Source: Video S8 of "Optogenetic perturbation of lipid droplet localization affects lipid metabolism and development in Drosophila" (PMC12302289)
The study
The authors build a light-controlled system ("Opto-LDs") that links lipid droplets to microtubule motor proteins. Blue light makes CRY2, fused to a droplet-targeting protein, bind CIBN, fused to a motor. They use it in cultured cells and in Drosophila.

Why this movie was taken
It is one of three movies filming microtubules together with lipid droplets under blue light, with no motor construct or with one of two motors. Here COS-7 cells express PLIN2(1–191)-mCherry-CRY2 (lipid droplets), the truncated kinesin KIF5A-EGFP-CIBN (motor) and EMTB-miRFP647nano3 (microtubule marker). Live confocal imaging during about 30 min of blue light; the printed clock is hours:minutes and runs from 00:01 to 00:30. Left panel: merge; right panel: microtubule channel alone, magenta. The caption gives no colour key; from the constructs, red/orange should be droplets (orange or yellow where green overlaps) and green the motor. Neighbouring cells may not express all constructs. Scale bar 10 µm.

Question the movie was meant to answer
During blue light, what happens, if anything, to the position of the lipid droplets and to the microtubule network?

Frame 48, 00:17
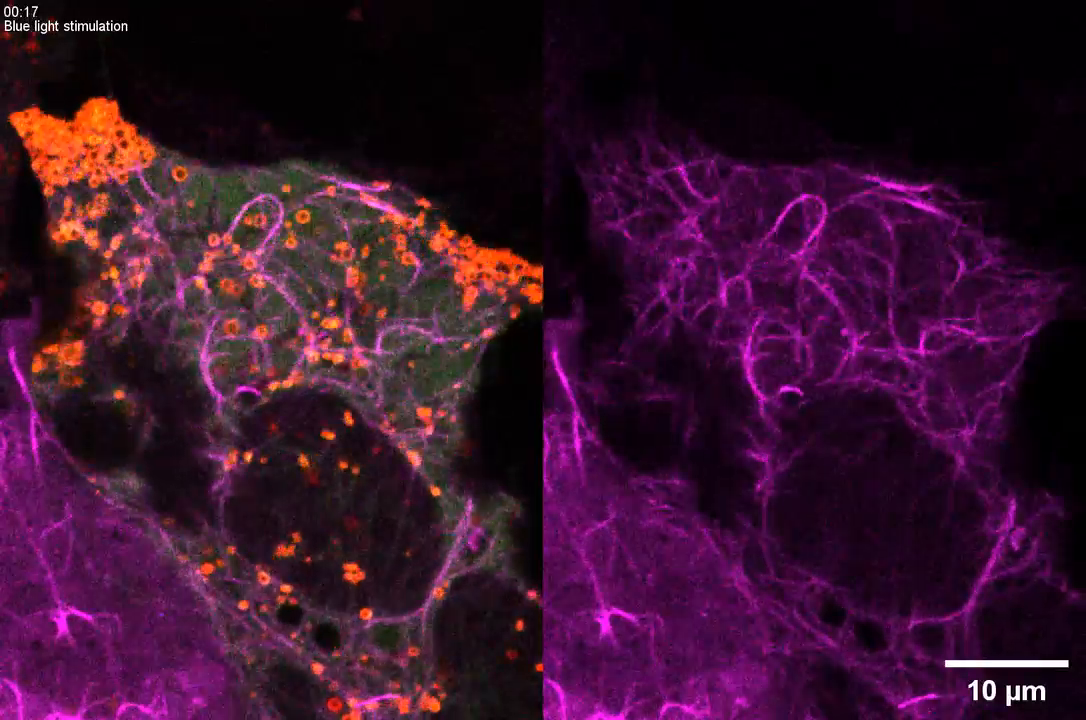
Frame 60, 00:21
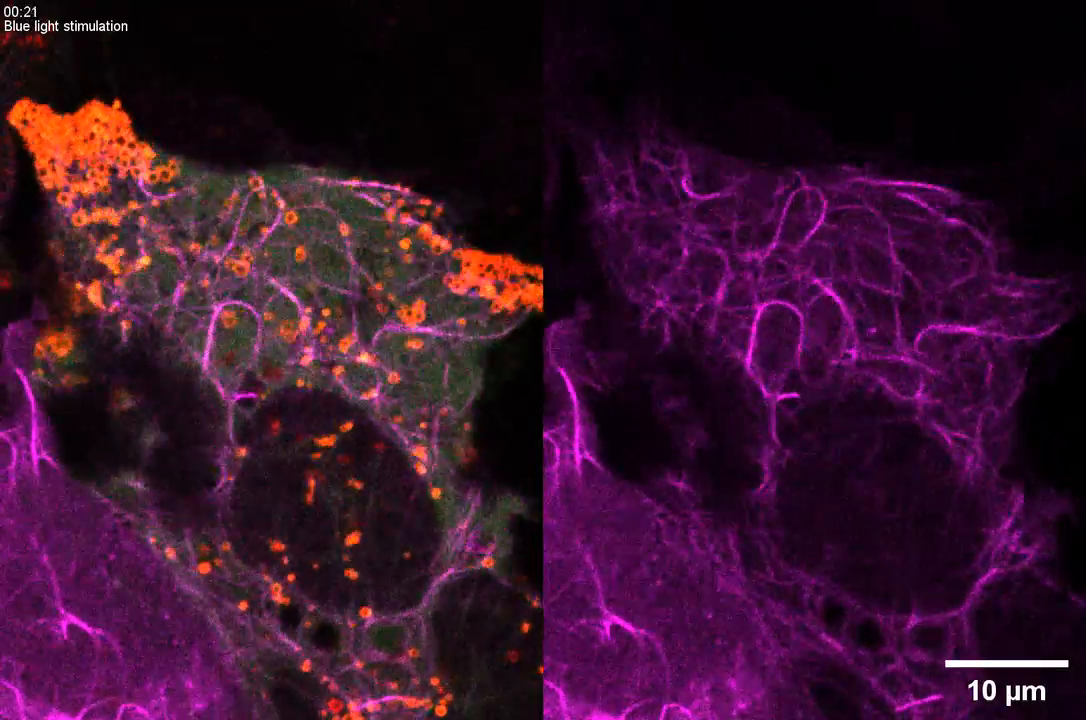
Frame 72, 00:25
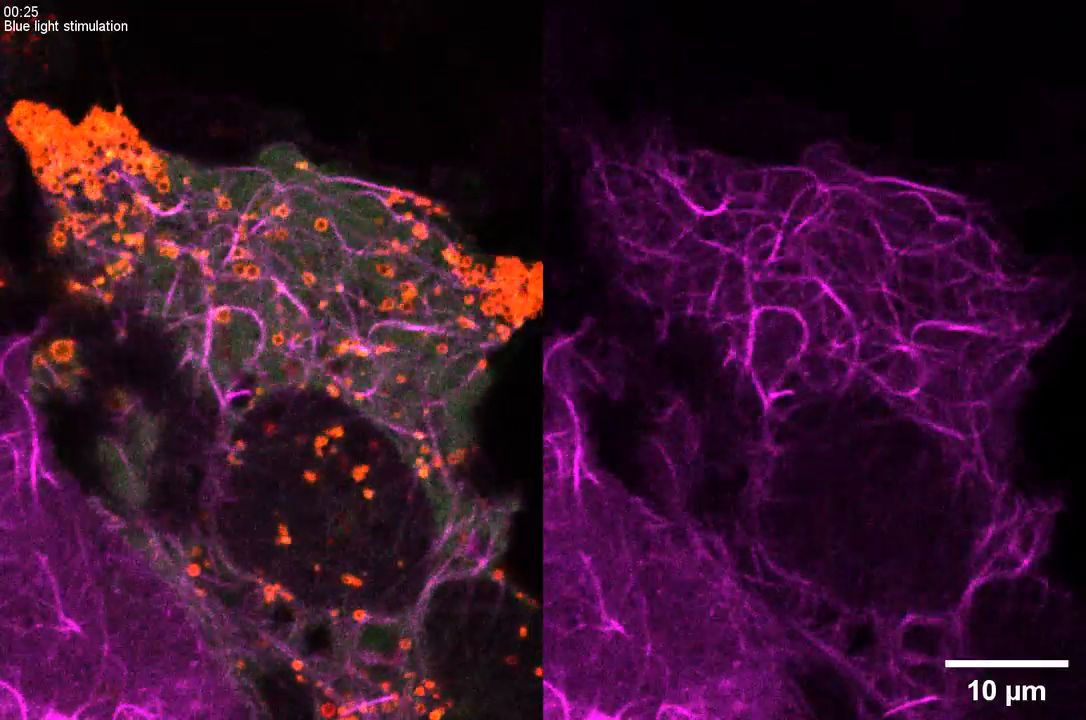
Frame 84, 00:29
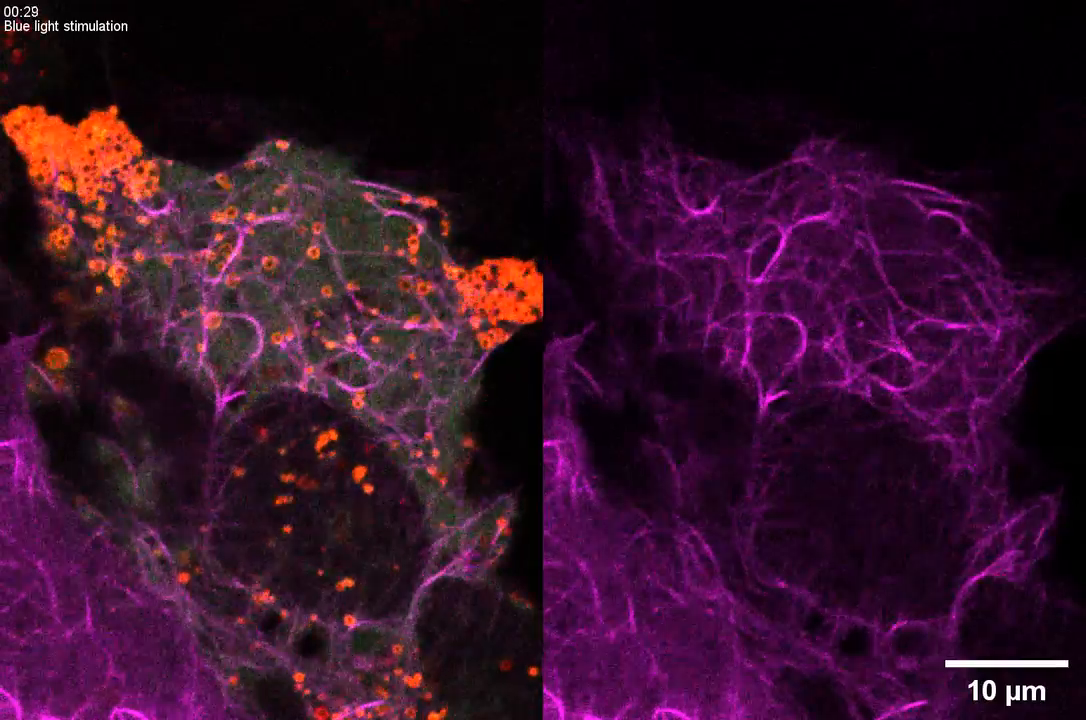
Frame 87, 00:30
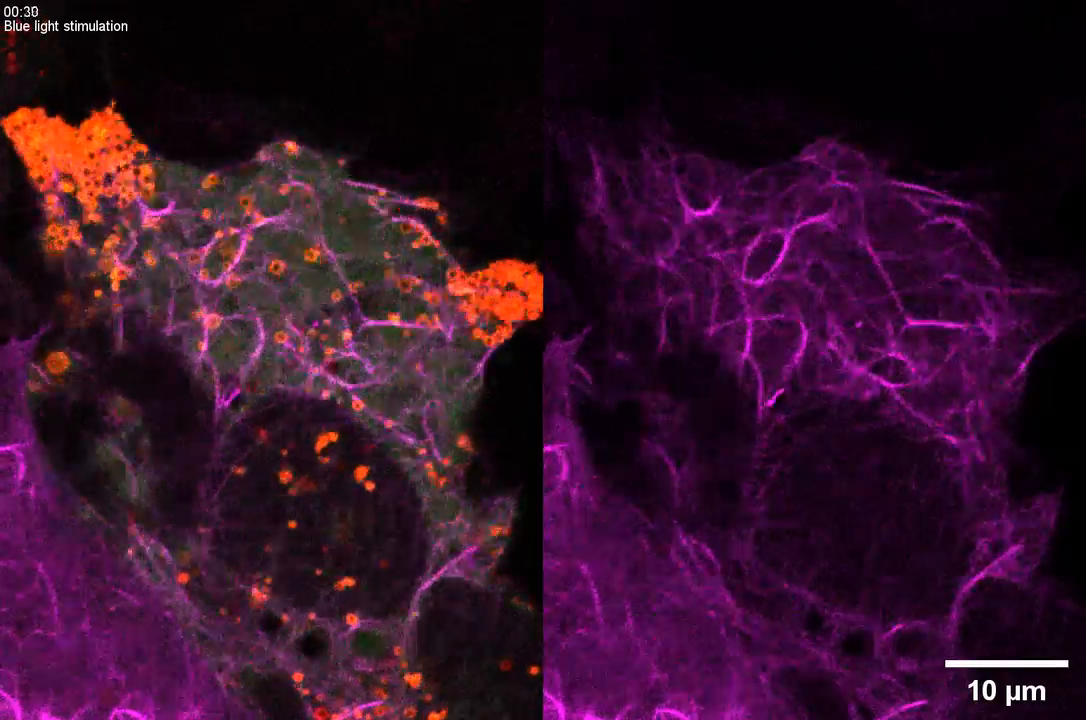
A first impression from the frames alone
The arch closes around a droplet that then stays for minutes at its shoulder. Frames: at about 00:14-00:17 a dim droplet-like disc lies in the hollow of the C-shaped bundle. When the C becomes an arch at about 00:18, a ring-shaped droplet sits just under its crown. From about 00:23 to 00:30 a droplet remains where the near limb meets the crown, and the crown flattens and kinks at that point. Frames a minute or so apart do not prove it is the same droplet. Inference: a motor-coated droplet bound to two bundles could act as a mechanical node that holds a bend, so a droplet would shape the network while hardly moving. This could explain why the arch outlasts the hairpin, which the notes guess is due to anchorage.

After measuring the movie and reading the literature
A fat droplet sits inside a microtubule bend
In one light-stimulated cell, one large fat droplet sits for about 14 minutes under a bend in a microtubule bundle and ends up touching its sharpest corner, but the bend was there before the droplet, and whether the droplet holds it was not tested.

The tests that would decide this, removing the droplet, switching off the light, or fast 3D imaging, cannot be run on this movie. What follows is one droplet at one arch in one cell.

Blue light couples kinesin to lipid droplets, and many gather at the cell edge. The first reader noticed a large one that stays inside a microtubule arch beside the nucleus, and proposed that it holds the bend.

The sitting is seen. The film has about thirty distinct images, one per minute. In 15 of 15 images, frames 45 to 87, one large ring links by steps of at most 0.6 µm without field drift, though a stricter gate breaks the chain. The earlier dim disc may be another droplet. The droplet starts about 1 µm from the bundle, probably not touching, and reaches it from about frame 66. With waypoints jittered, the sharpest point of the bundle lies beside the droplet in 11 of 12 images from frame 54, against about 18% by chance; frame 54 fails, as do most earlier images. These images are minutes of one event, not repeats.

The holding is not shown. The C and its tight crown precede the droplet. The radius does not shrink steadily: about 1.0 µm at frame 54, before contact, up to 1.65 µm at frame 75, then 0.9 µm at the end. The opposite shoulder stays curved with no droplet. Heights change together (r = 0.58, p = 0.05), sideways steps do not. The corner looks like a junction, which could itself detain a large droplet.

Comparisons lean the same way but are few. One no-motor loop in S7 keeps its shape in all 29 sampled frames with its crown apparently empty; its bundle is thicker and the cell differs. The hairpin in this cell had droplets under its crown and later opened, which fits either view. Near droplets, bundles in S8 are slightly more curved overall (z 3.7), but not from frame 45 on (z 0.2). Six other tracks last as long, most of them far from the arch.

The paper calls the network largely unaltered and does not mention this in the passages read; all four figures were viewed, but Supplemental Fig. S3A was not available. The nearest opened paper reports cargo pausing for seconds at microtubule intersections. New here is only a minutes-long stay of a lipid droplet at a bundle's sharpest corner, once. I read it as a droplet detained at an existing bend; that it sharpens or holds the corner remains an untested possibility.

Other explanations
(1) MECHANICAL NODE, the droplet holds the bend (about 20%). For: curvature maximum stays at the droplet (11 of 12 images), tightest late radius at contact, vertical co-motion, green ring. Against: bend precedes droplet, similar radius at frame 54 before contact, radius widens again at frame 75, right shoulder curved with no droplet, no sideways step co-motion, S7 loop. The S8 hairpin had droplets under its crown in frames 42-57, probably not all the same ones, was still a loop at 60-69, then opened: prop removed or mere passage.
(2) FOOT ANCHORAGE keeps the arch, droplet incidental (about 15%). For: by eye the lower foot stays near the bright rod at the nuclear edge. Not measured.
(3) DIFFERENT DEPTH, overlap in projection (about 5%). One plane, no z data. Against: both sharp, and they converge over minutes.
(4) DIFFERENT DROPLETS in turn: unlikely after frame 45, open for frames 39-42, possible near frame 57.
POPULATION: near droplets in S8 the fraction of strongly curved ridge is 0.268 against 0.223 (z 3.7), but 0.225 against 0.222 from frame 45 on (z 0.2); S7 z 1.1; S9 z 0.6 (178 detections). Concave side S8 0.48 against 0.40 (z 2.2), frames 45+ z 2.1; S7 z 0.9; S9 z -0.8. The measure does see the arch corner (above the arch median in 11 of 12 images, clearly missed at frame 87). Frames are not independent, so the z values are too large.

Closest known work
NEAREST: PMC5482975 (passages read). Endolysosomes pause at microtubule intersections when spacing is comparable to their size; steric trapping or extra motors are both considered. Same: large motor cargo stalled at a junction. Differs: pauses of about 6 s, stabilised microtubules, no bending. Left as new: a lipid droplet, a stay of about 14 min, and its place at the sharpest corner of a bundle, in one example.
PMC12937800 (passages read): pauses are motor-engaged; argues pausing motion is not just microtubule remodelling. No bundle shape.
PMC9106579 (passages read): microtubules denser round stress granules and too rigid to be substantially bent by sub-micrometre granules, with some bending at larger in vitro droplets. No motor-driven cargo.
PMC10120019 (passages read): droplets disrupt actin and microtubule networks in hepatocytes; population measures, not one droplet.
PMC9730755 (passages read): kinesin clusters bend bundles in vitro; no organelle.
Searched only by title and abstract in open papers, so absence is weak evidence.

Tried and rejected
Drift, or repeated frames taken as persistence: rejected. Corner match as an accident of hand-placed waypoints: rejected for frames 57-87 by jittered retracing, not for frame 54. General enrichment of droplets at bends: weak overall, absent after frame 45; the measure was then checked on the arch corner and sees it. Sideways coupling: no step correlation. Droplet needed for any loop to last: contradicted by 1 S7 loop. Unique immobility: not supported. Not testable: depth, which moves first, removal of droplet or light.

